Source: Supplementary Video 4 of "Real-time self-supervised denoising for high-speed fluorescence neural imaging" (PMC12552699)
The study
The authors present FAST, a small self-supervised neural network that denoises fluorescence recordings of neural activity, and test it on calcium, voltage and volumetric imaging data.

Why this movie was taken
It is the population voltage imaging test. Spinal cord neurons of a living zebrafish larva express the voltage indicator zArchon1, whose fluorescence reports membrane potential; green is the display colour. The data come from an earlier study and were recorded by light-sheet microscopy at 1,000 Hz. The same recording is shown twice: RAW (top) and after FAST (bottom). Under each strip, two boxed, manually outlined cells (pink and orange) are enlarged beside their fluorescence traces (blue, axes unlabelled); a small red mark on each trace appears to show the current time. The supplement mentions four neurons, but only two are boxed here. Playback is slowed 10-fold; the printed clock runs from 15.221 to 15.619 s. Scale bar 20 µm.

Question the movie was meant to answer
How do the images of the neurons and their voltage traces compare between the raw and the processed recording?

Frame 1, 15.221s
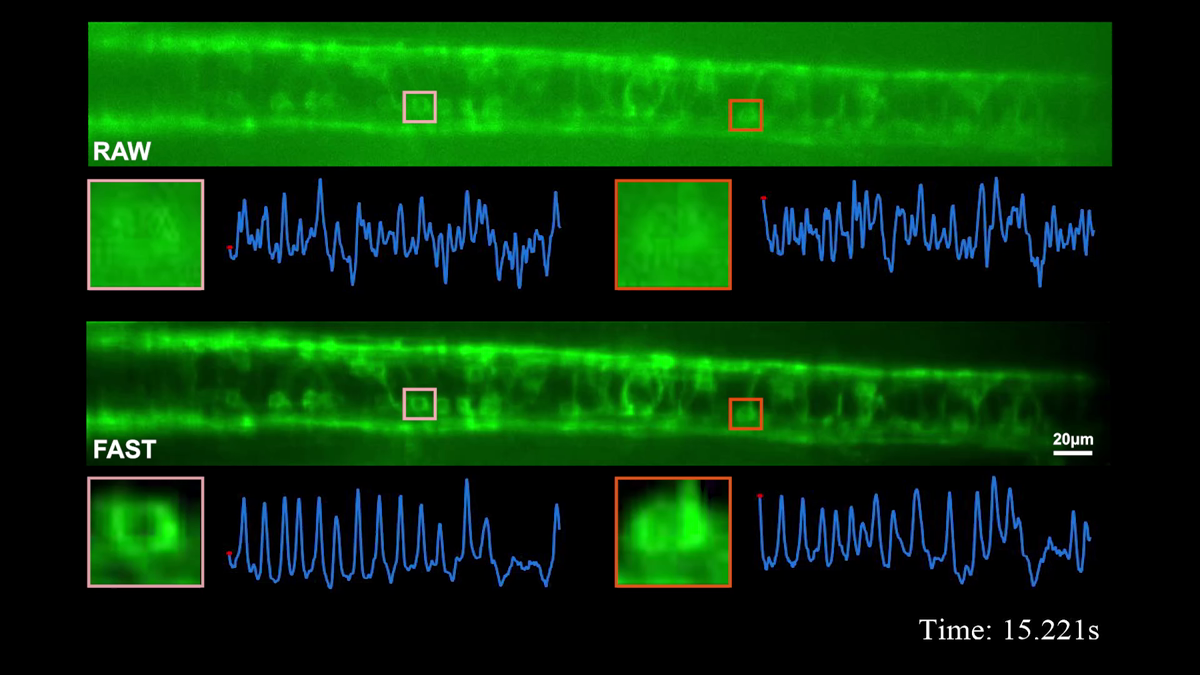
These are neurons in a living larva's spinal cord, where interneurons and motor neurons form circuits that drive swimming. zArchon1 sits in the membrane and brightens as a cell depolarises, so fluorescence follows voltage directly, at one sample per millisecond. The label outlines rounded cell bodies between two bright bands running along the cord, probably dense neuropil and axon tracts; fine processes link some cells to the bands. The pink-boxed neuron appears in FAST as a ring around an unlabelled interior, as expected for a membrane protein, whereas in RAW it barely rises above background. The orange-boxed cell is less cleanly resolved, perhaps because neighbouring membrane overlaps it.

The experiment asks whether denoising recovers each cell's voltage. The full traces are already drawn: FAST shows a train of sharp peaks in both cells, with a quieter stretch late in the pink cell's trace, while RAW is much more irregular. If each trace spans this clip, the peaks come roughly every 25 ms, within the range of larval swim rhythms, but they could be spikes or rhythmic synaptic depolarisations.

At the start, the pink cell's marker lies low, near its baseline, and the orange cell's lies near a peak. If upward means depolarised, the two neurons are at different phases of their activity.

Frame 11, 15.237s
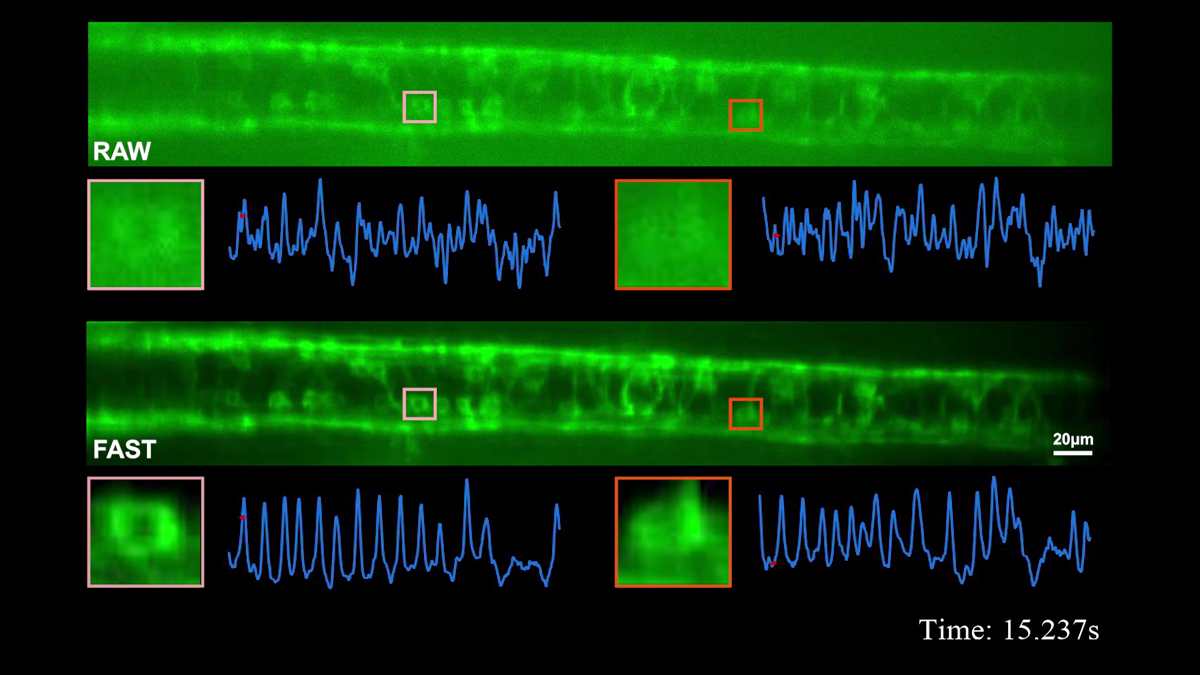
The two neurons have exchanged states: the orange-boxed cell repolarised while the pink-boxed cell began to depolarise. In FAST, the orange cell's trace drops most of the way to its trough within about 5 ms and then stays low as its soma dims. The upright strand beside it seems to stay bright, but it sits at the top of the display range, so it cannot show dimming. The pink cell sinks slightly, ramps up slowly from about 15.228 s and then climbs steeply toward its first peak.

Such edges could suit spikes, as voltage-gated sodium and potassium channels would produce, and pink's slow ramp before its steep rise would suit synaptic excitation building up first, so spikes riding on rhythmic synaptic drive remain possible. The markers' pace confirms that the traces span the clip, supporting the roughly 25 ms spacing. Swim circuits do fire cells at staggered phases, but one exchange cannot establish alternation.

RAW also shows the pink rise, whereas the orange fall is slower and shallower there, so its exact speed is uncertain.

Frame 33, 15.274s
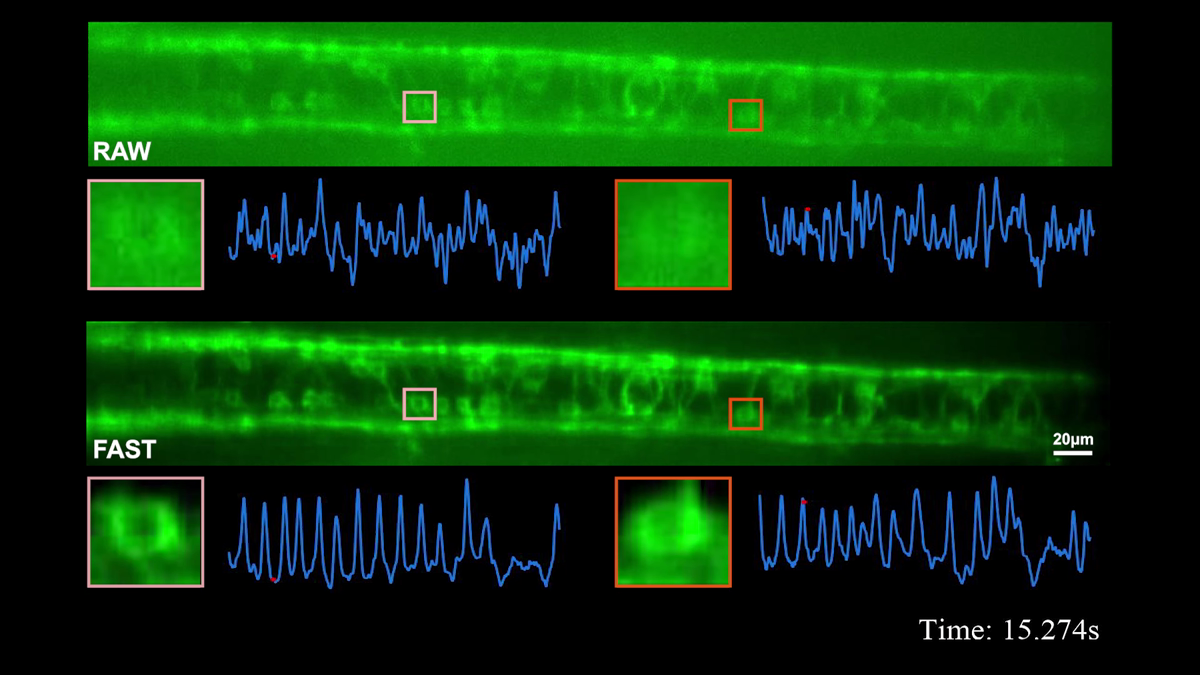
The two neurons now repeat their cycles with a steady offset. In FAST, the pink cell repolarised right after its first peak, fired another brief depolarisation near 15.264 s and is back in its trough. The orange cell depolarised twice, near 15.248 and 15.273 s; it is just past the second peak, and its soma outline is brighter and fuller than in the trough.

Each cell repeats about every 25 ms, with orange peaking roughly 9 ms after pink, about a third of a cycle. This fits a shared rhythmic drive, probably the swim circuit, reaching cells at different phases, rather than the strict exchange I described earlier. The boxed cells lie some 170 µm apart, so a difference in cell type or inputs may add to any conduction delay.

The peaks last several milliseconds, broad for single spikes, which weakens my spike reading and favours synaptic depolarisations, unless denoising smoothed them. RAW has matching peaks, but the orange cell's are mixed with others of similar size.

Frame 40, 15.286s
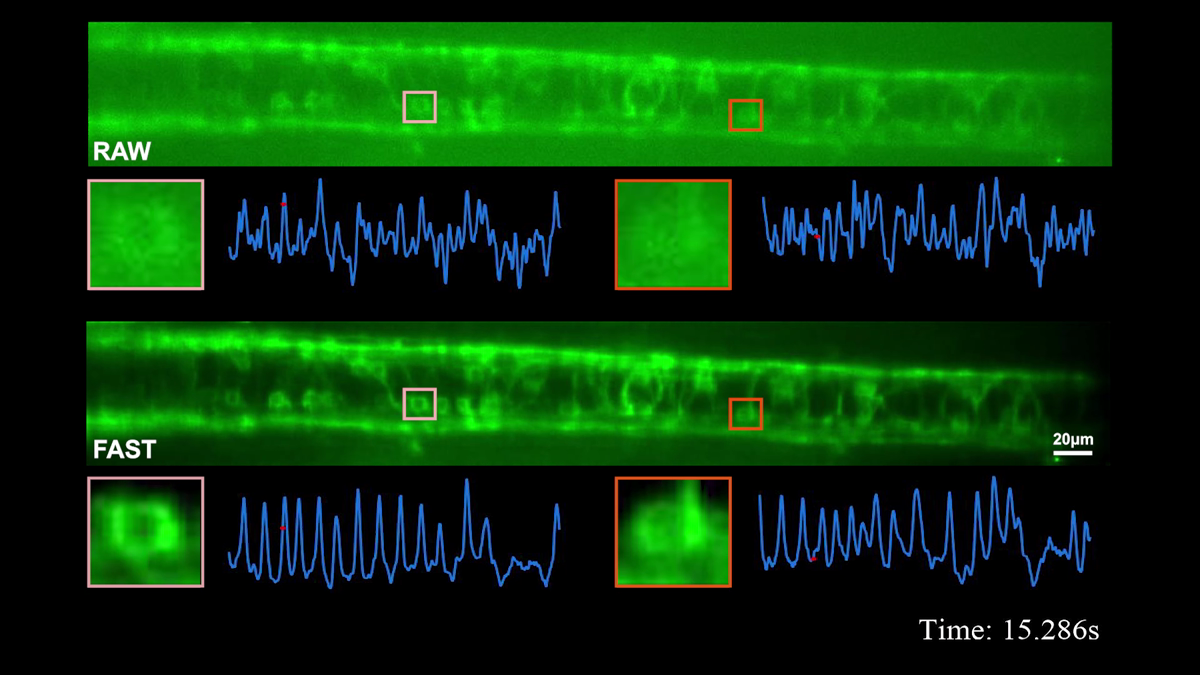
The offset rhythm continues: the orange-boxed cell repolarises first, and the pink-boxed cell then begins its third depolarisation about 25 ms after its second. In FAST, the orange cell falls from near its peak to its trough over roughly 5 ms and stays there, its soma dimming. The pink cell rests low for most of the interval, then climbs steeply in the last few milliseconds, and its membrane ring brightens.

A held trough followed by an abrupt rise would suit rhythmic excitation. In larval zebrafish swim circuits, excitation in one phase is commonly followed by inhibition from the opposite side of the cord, so inhibition could be helping to hold these cells down, though the trough could equally be rest between excitatory inputs.

RAW reproduces the pink rise well, but its orange marker falls only to mid-level, so that cell's trough is less secure.

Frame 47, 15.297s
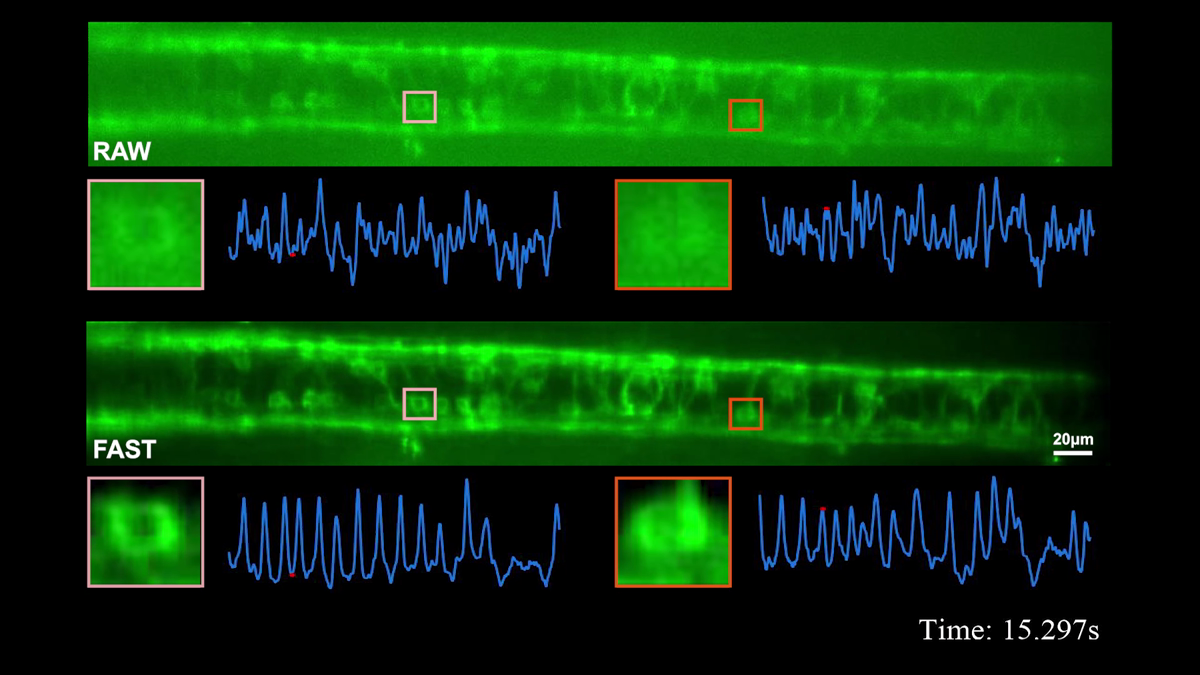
The two neurons complete another turn of the offset rhythm: the pink-boxed cell peaks and repolarises, then the orange-boxed cell depolarises. In FAST, the pink cell peaks near 15.289 s, returns close to its trough by 15.294 s and stays there as its membrane ring dims. The orange cell leaves its trough and reaches its third peak near 15.297 s, its soma outline filling in. The lag is again about 8 ms and each cell's period about 25 ms, strengthening the case for shared rhythmic drive. A pulse some 6–7 ms wide at half-height still suits synaptic depolarisation better than a bare spike.

RAW shows both the pink fall and the orange rise, so this cycle does not rest on denoising alone. The drawn FAST traces place the next peak of each cell only about 16 ms ahead, suggesting the common drive briefly quickens.

A granular patch just outside the cord near the pink cell brightens in about 5 ms and persists; its presence in RAW too could reflect material moving into the light sheet rather than voltage.

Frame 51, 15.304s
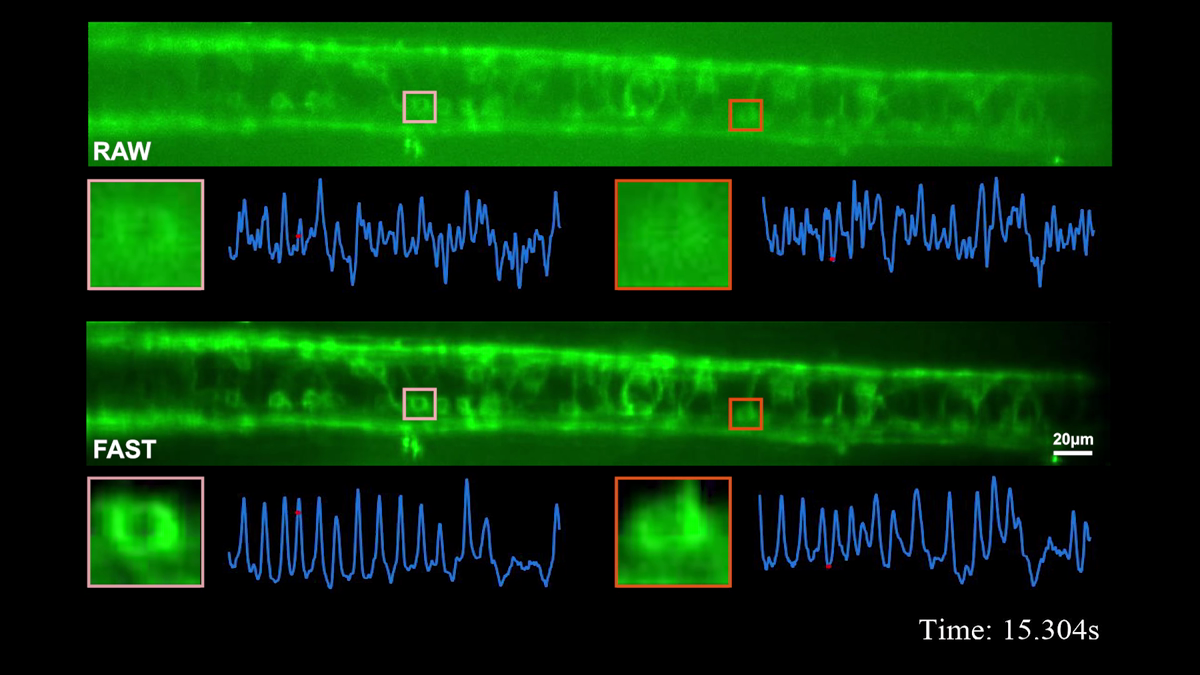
The pink-boxed neuron starts depolarising again while the orange-boxed one repolarises, and the rhythm has quickened as the traces foretold. In FAST, the pink cell creeps up from its trough, then climbs steeply after 15.302 s to near its fourth peak, brightening its membrane ring. The orange cell falls fastest between 15.299 and 15.301 s and settles into its trough as its soma dims.

Pink's new peak comes about 16 ms after its last, or about 60 Hz, still within larval swim frequencies. The preceding orange peak falls roughly midway between these two pink peaks, so an unchanged lag of about 8 ms now spans half a cycle rather than a third. One short cycle cannot show whether the cells keep a fixed delay or a fixed phase. A brief strengthening of shared excitatory drive could explain the quickening.

RAW gives a smaller pink rise and holds the orange cell high until after 15.302 s, leaving the timing of its repolarisation uncertain by a few milliseconds.

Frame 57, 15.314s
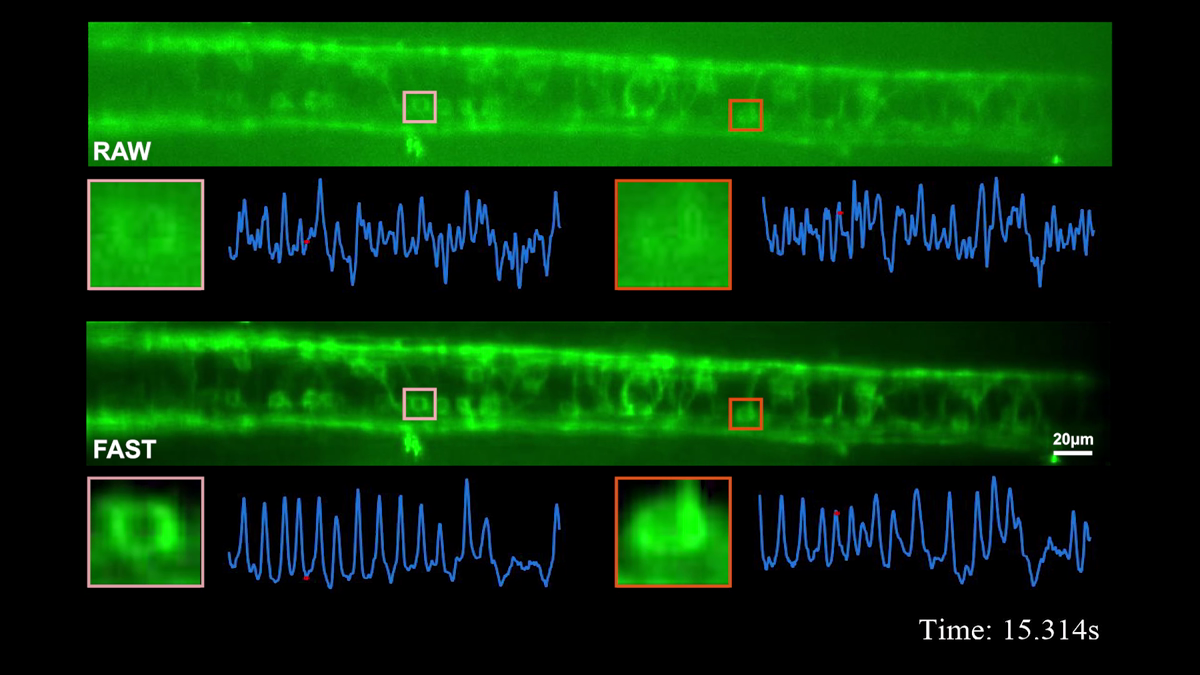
The pink-boxed neuron finishes its early fourth depolarisation and repolarises, and the orange-boxed one follows with its own. In FAST, pink peaks near 15.306 s, falls fastest around 15.309 s and then rests in its trough, its membrane ring dimming. Orange stays low until about 15.309 s, climbs as its soma fills in, and is at a slightly smaller peak by 15.314 s.

Orange's period has therefore also shortened to about 16 ms, while its lag behind pink remains about 7–8 ms. Keeping the delay through a cycle that shortened by a third favours a fixed delay over a fixed phase, as if one transient change in swim drive reached both cells in turn. The drawn FAST traces may soon challenge this: both next peaks fall near 15.329 s, so the lag would vanish and separate inputs would become more likely.

RAW supports pink's fall and orange's rise, but its pink signal is already climbing again by 15.314 s, leaving the length of that trough uncertain.

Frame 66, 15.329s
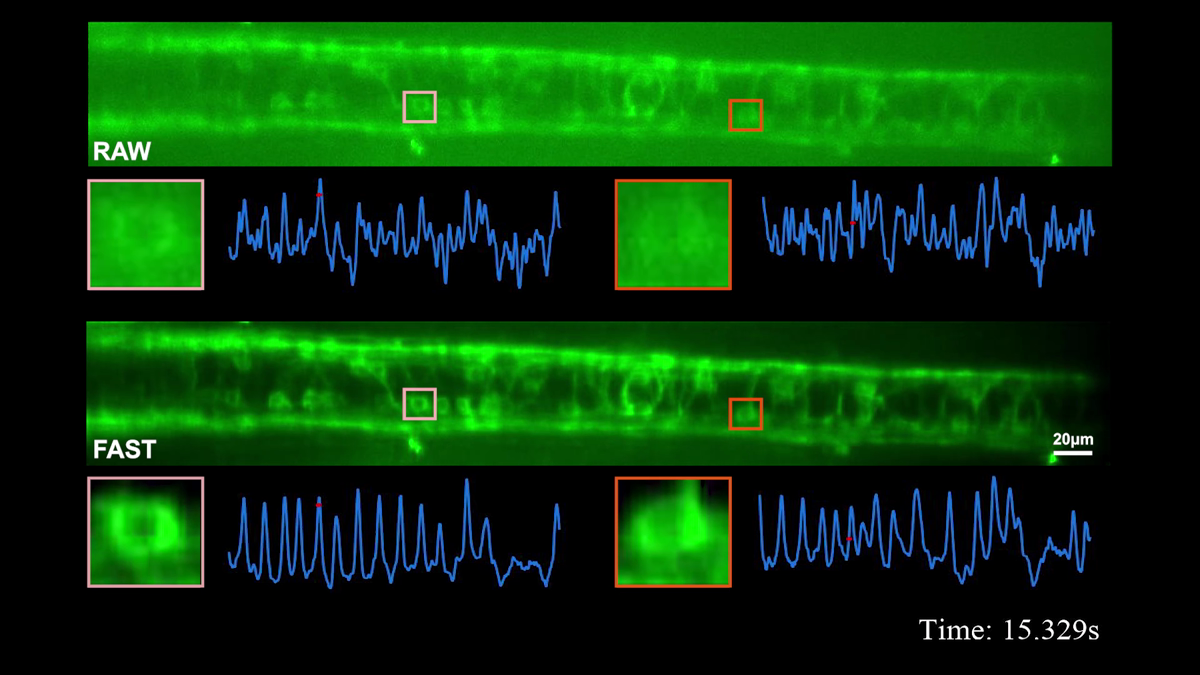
The two neurons now depolarise almost together because their cycles have come apart in length: the pink-boxed cell returns to about 25 ms, while the orange-boxed one starts its next depolarisation after about 18 ms. In FAST, pink leaves its trough slowly from about 15.318 s, then climbs steeply after 15.324 s to near its fifth peak as its ring brightens. Orange sinks gradually to its trough near 15.326 s, over about 12 ms, and is only halfway up its next rise, so my forecast of zero lag was slightly off: orange will peak some 2 ms later.

That shortened lag weakens a fixed delay from one common drive. Probably each cell also receives its own inputs, or the rhythm reaches different cord segments with changing timing. Pink's slow ramp before its steep rise would suit synaptic excitation building up before stronger input or a regenerative response, and orange's slow fall would suit excitation that lingers.

RAW supports both late rises, with pink near its highest peak and orange leaving a trough near 15.327 s, though pink's ramp is irregular there.

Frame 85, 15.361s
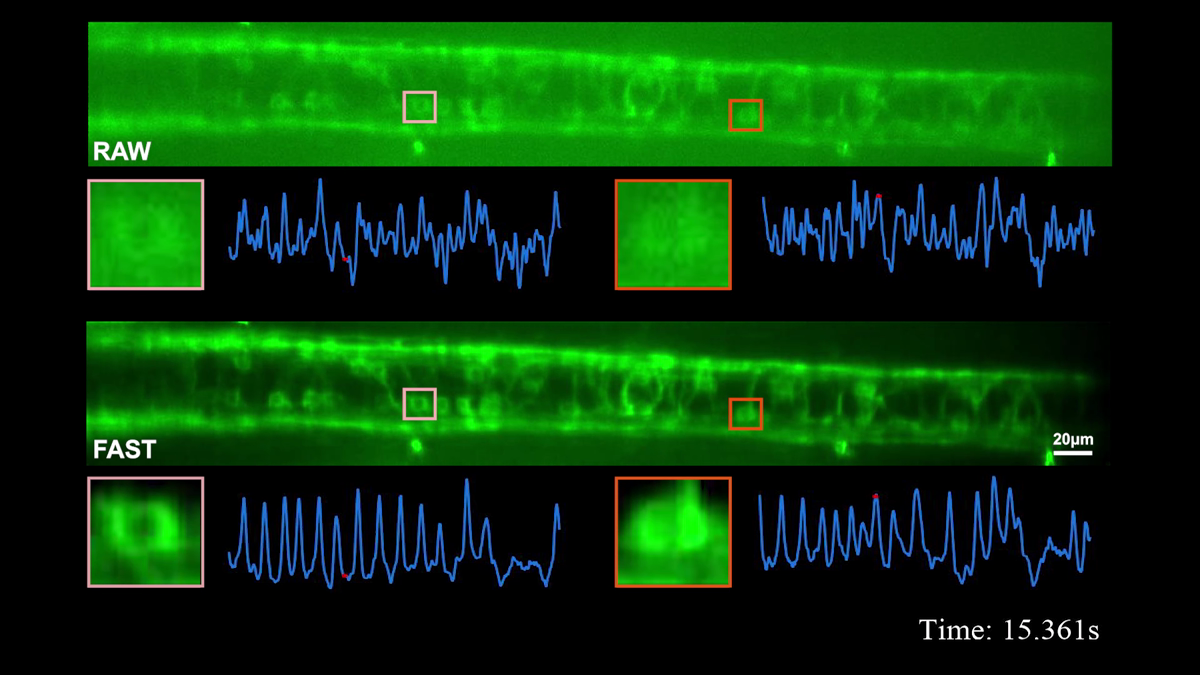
The two neurons separate again: the pink-boxed cell completes one smaller, 20 ms cycle while the orange-boxed one fits two shorter cycles, of about 13 and 17 ms, into the same stretch. In FAST, pink repolarises to a deep trough by about 15.344 s, jumps to its lower sixth peak near 15.351 s and is back in its trough by 15.361 s, its ring dimming. Orange peaks just after pink, near 15.332 s, falls partway by 15.339 s, rises to a small peak near 15.346 s while pink is at its lowest, then reaches a full peak near 15.361 s with its soma filled in.

The lag is therefore about 10 ms again, but orange's small event has no pink counterpart. This supports some separate synaptic input, probably beside a shared swim drive; orange's raised trough and smaller event would suit excitation arriving faster than the cell can fully repolarise.

RAW supports pink's sixth peak and orange's two later ones, and brightening of the orange cell at 15.346 s is also visible in the RAW image itself, so the extra event is probably real. RAW makes it as tall as its neighbours, so its weakness is uncertain.

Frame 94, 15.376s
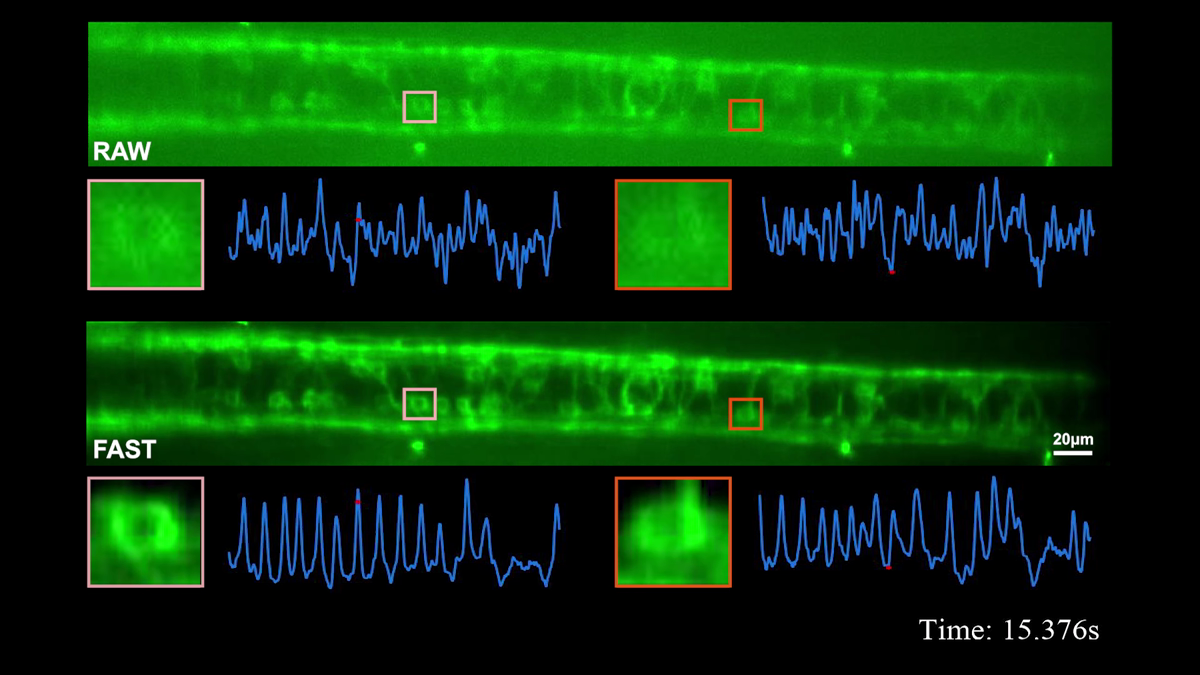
The two neurons swap states again, and the pink-boxed cell returns to its longer cycle. In FAST, pink stays in its trough until about 15.371 s, then depolarises steeply in 5 ms, reaching just below its seventh peak at 15.376 s as its membrane ring brightens. That is about 25 ms after its sixth peak. Orange repolarises over roughly 10 ms, more slowly than in its first cycles, and sits in its trough with its soma dimmed.

The drawn FAST trace makes this pink peak its tallest so far. Stronger excitatory drive could explain that, or a rebound after inhibition, which the tadpole swim rhythm relies on (PMC6303192). However, in RAW several earlier pink peaks are as tall or taller, so its size is uncertain.

RAW does support the timing of pink's rise, which follows a deep dip at 15.371 s, and brings orange to a deep trough at 15.376 s, making this orange trough more secure than the earlier one at 15.286 s.

